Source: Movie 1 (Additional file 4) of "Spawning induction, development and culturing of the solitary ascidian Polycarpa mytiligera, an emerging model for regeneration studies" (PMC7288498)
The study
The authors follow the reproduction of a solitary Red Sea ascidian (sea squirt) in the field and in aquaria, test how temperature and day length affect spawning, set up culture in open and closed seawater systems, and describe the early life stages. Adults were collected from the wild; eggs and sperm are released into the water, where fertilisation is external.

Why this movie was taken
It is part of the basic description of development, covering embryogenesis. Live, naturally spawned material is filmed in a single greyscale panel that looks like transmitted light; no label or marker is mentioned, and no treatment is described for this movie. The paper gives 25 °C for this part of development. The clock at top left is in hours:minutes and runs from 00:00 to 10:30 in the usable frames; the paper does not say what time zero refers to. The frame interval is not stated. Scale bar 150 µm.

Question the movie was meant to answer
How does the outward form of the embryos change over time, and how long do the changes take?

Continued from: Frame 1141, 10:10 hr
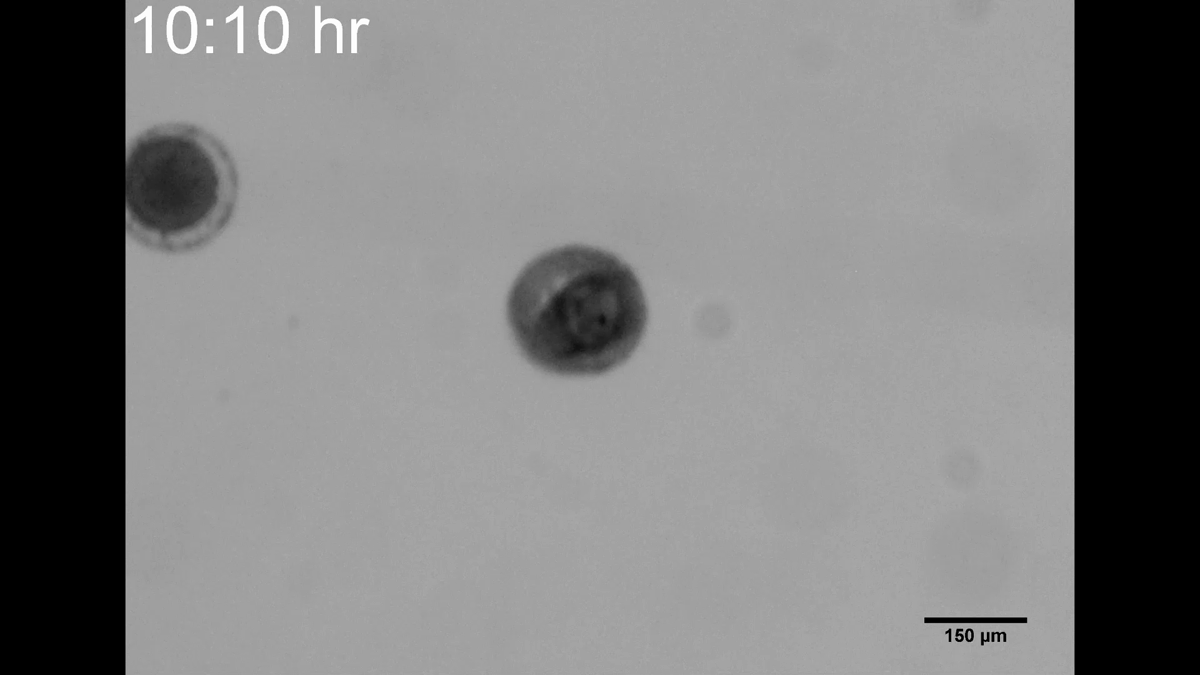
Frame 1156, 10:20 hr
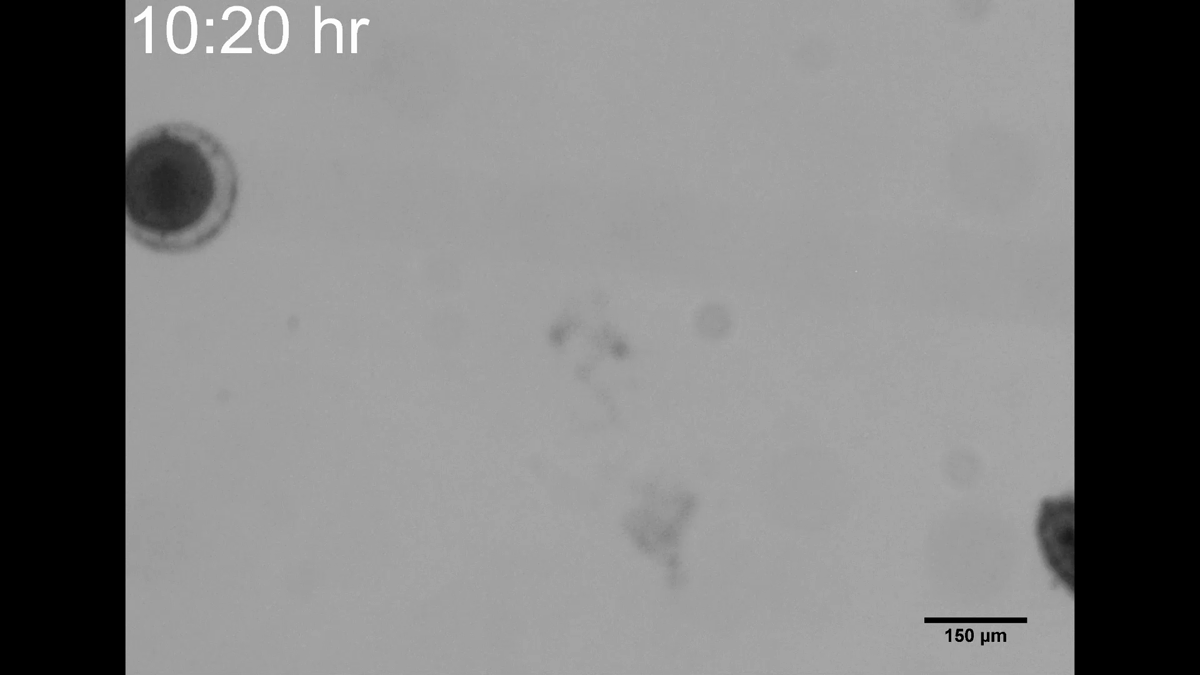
The larva has probably hatched: within ten minutes its coiled body and round coat have gone, leaving only faint, ragged, out-of-focus patches where it lay and nearby. These are probably torn coat and shed test cells, though neither can be identified. In other ascidians, hatching enzymes weaken the coat while tail-muscle contractions flex the larva against it, so release can be abrupt. That makes flexing a more plausible cause of the changed pose at 10:10, though the coat's slight widening then is too small to show softening.

A dark, tapered body without a surrounding coat now enters the far edge of the field, several egg diameters away. It is probably the trunk of the freed larva: it is blunt at one end with a darker central patch, and hatched larvae in the paper's other film have blunt-fronted trunks with one pigment spot. It is cut off, however, no tail is visible and it might be another individual. Swimming or water movement could have carried it there; the escape itself was not recorded.

If this is hatching, it came 10:10–10:20 after the four-cell view. The uncleaved egg remains a single cell in its closed coat.

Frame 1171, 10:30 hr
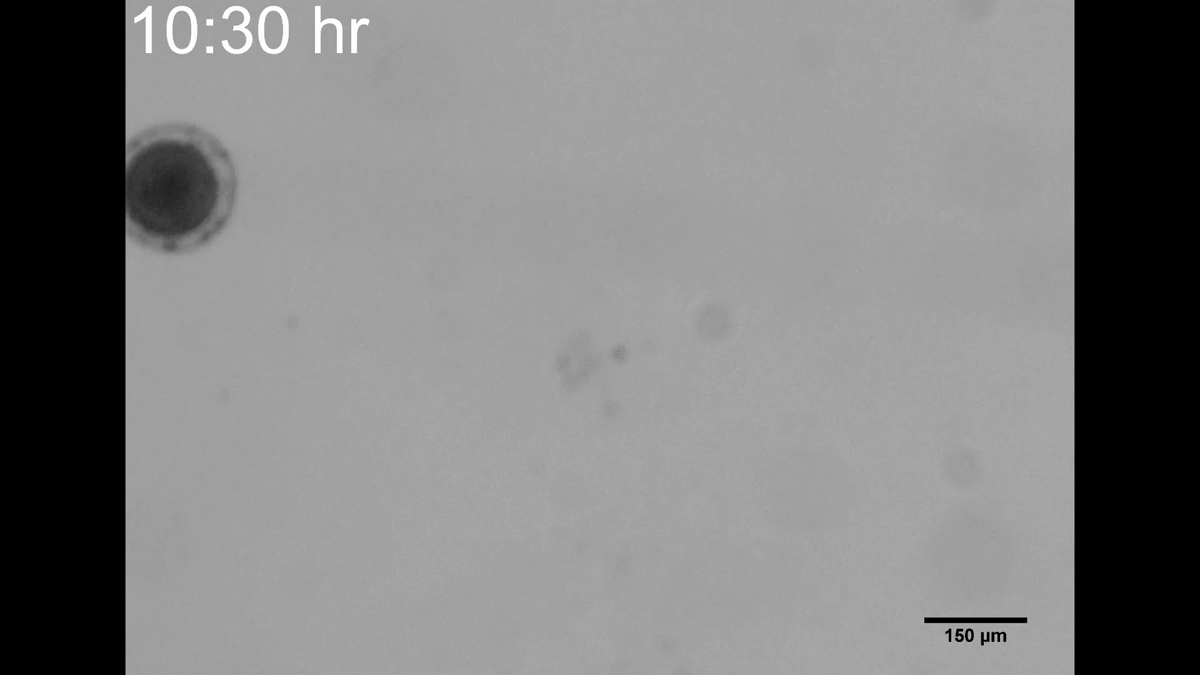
The freed larva has probably swum out of view: the dark, tapered body at the edge of the field at 10:20 is gone by 10:30, and no larva or tail is visible. In other ascidians, newly hatched tadpoles swim by alternating contractions of the muscle on either side of the notochord, which helps them disperse before settling. Ten minutes is ample for that, but one disappearance cannot separate swimming from passive drift, and the body's identity stays uncertain.

The larger ragged patch left near the hatching site has also gone, and the smaller one has become a faint clump with a few separate specks. Loose test cells or coat fragments scattered by water movement would do this. No empty coat is recognisable, so hatching remains an inference.

The uncleaved egg has shifted toward the middle of its closed coat, where granules now show around it. It stayed single through its neighbour's whole embryogenesis, which fits non-fertilisation or arrest.

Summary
An ascidian embryo builds a swimming larva from maternal stores, dividing and reshaping a nearly fixed volume inside its coat. One *Polycarpa* embryo began at four cells (00:00) and cleaved rapidly, its blastomeres alternately bulging and flattening, into a finely faceted ball by 01:20. It probably gastrulated between about 02:00 and 03:10, first as a broad, flattened body that filled the coat until 02:40, then narrowing into a dense, compact one, although no blastopore was seen; the brief compact form at 02:00 was probably a change of view. Elongation followed from an oval at 03:30 to about 1.5 times as long as wide at 04:50, probably with neurulation, and trunk and tail were distinct by 05:50–06:10. The tail then lengthened, probably driven by notochord cells as in other ascidians, and by 07:30 curled around the yolky trunk, encircling most of it by 08:50. One dark, probably pigmented spot lay in the trunk beside a paler area from 09:00 to 10:10. The larva had probably hatched by 10:20, and by 10:30 only scattered remnants lay near its former site. The other two eggs never visibly cleaved, though one left view before 03:30.

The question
The movie answers partly. Outward form passes from four cells (00:00) to a many-celled ball (01:20), a compact oval (03:30), an elongated embryo (04:50), a tailbud (05:50–06:10) and a coiled-tail larva (07:30–10:10). These broad changes are clear, and probable hatching comes 10:10–10:20 after the four-cell view. *Ascidiella* takes about 14.7 hours over the same span at 20 °C (PMC8718802), so the faster pace here fits warmer water, though the species differ. Fertilisation and the first two cleavages precede the clock, so total development time is unknown. Exact cell counts, gastrulation and neural closure stay uncertain because the embryo is opaque and rolls, and hatching falls between time points. Absolute size is uncertain too, since the scale bar stayed the same through a 1.3-fold magnification change. Only one embryo developed, so variation cannot be judged.

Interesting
First, a persistently uncleaved egg developed pale patches by about 02:30 that merged into one central zone by 05:10–05:20, then faded after 06:10. This could reflect ageing of an unfertilised egg, or nuclear activity without cell division. The change is clear, its cause unknown. DNA and sperm-nucleus staining, with deliberately unfertilised controls, would distinguish these.

Second, one sharp dark spot kept its place beside a pale, rounded area of the trunk for over an hour, and hatched larvae of this species in the paper's other film also show a single spot. It is very probably a pigmented sense organ, perhaps like the single photolith of some colonial relatives (PMC10973136); whether it senses gravity, light or both is unknown. Electron microscopy and tests of light and gravity responses, with and without melanin synthesis, would help.

Third, the coat was about 2% wider, with its long axis turned, just before it disappeared within ten minutes. Enzymatic softening plus tail flexing could explain this, but a turning oval coat and slight defocus could too; confidence is low. Faster imaging, with muscle paralysis or protease inhibitors applied separately, would test each contribution.

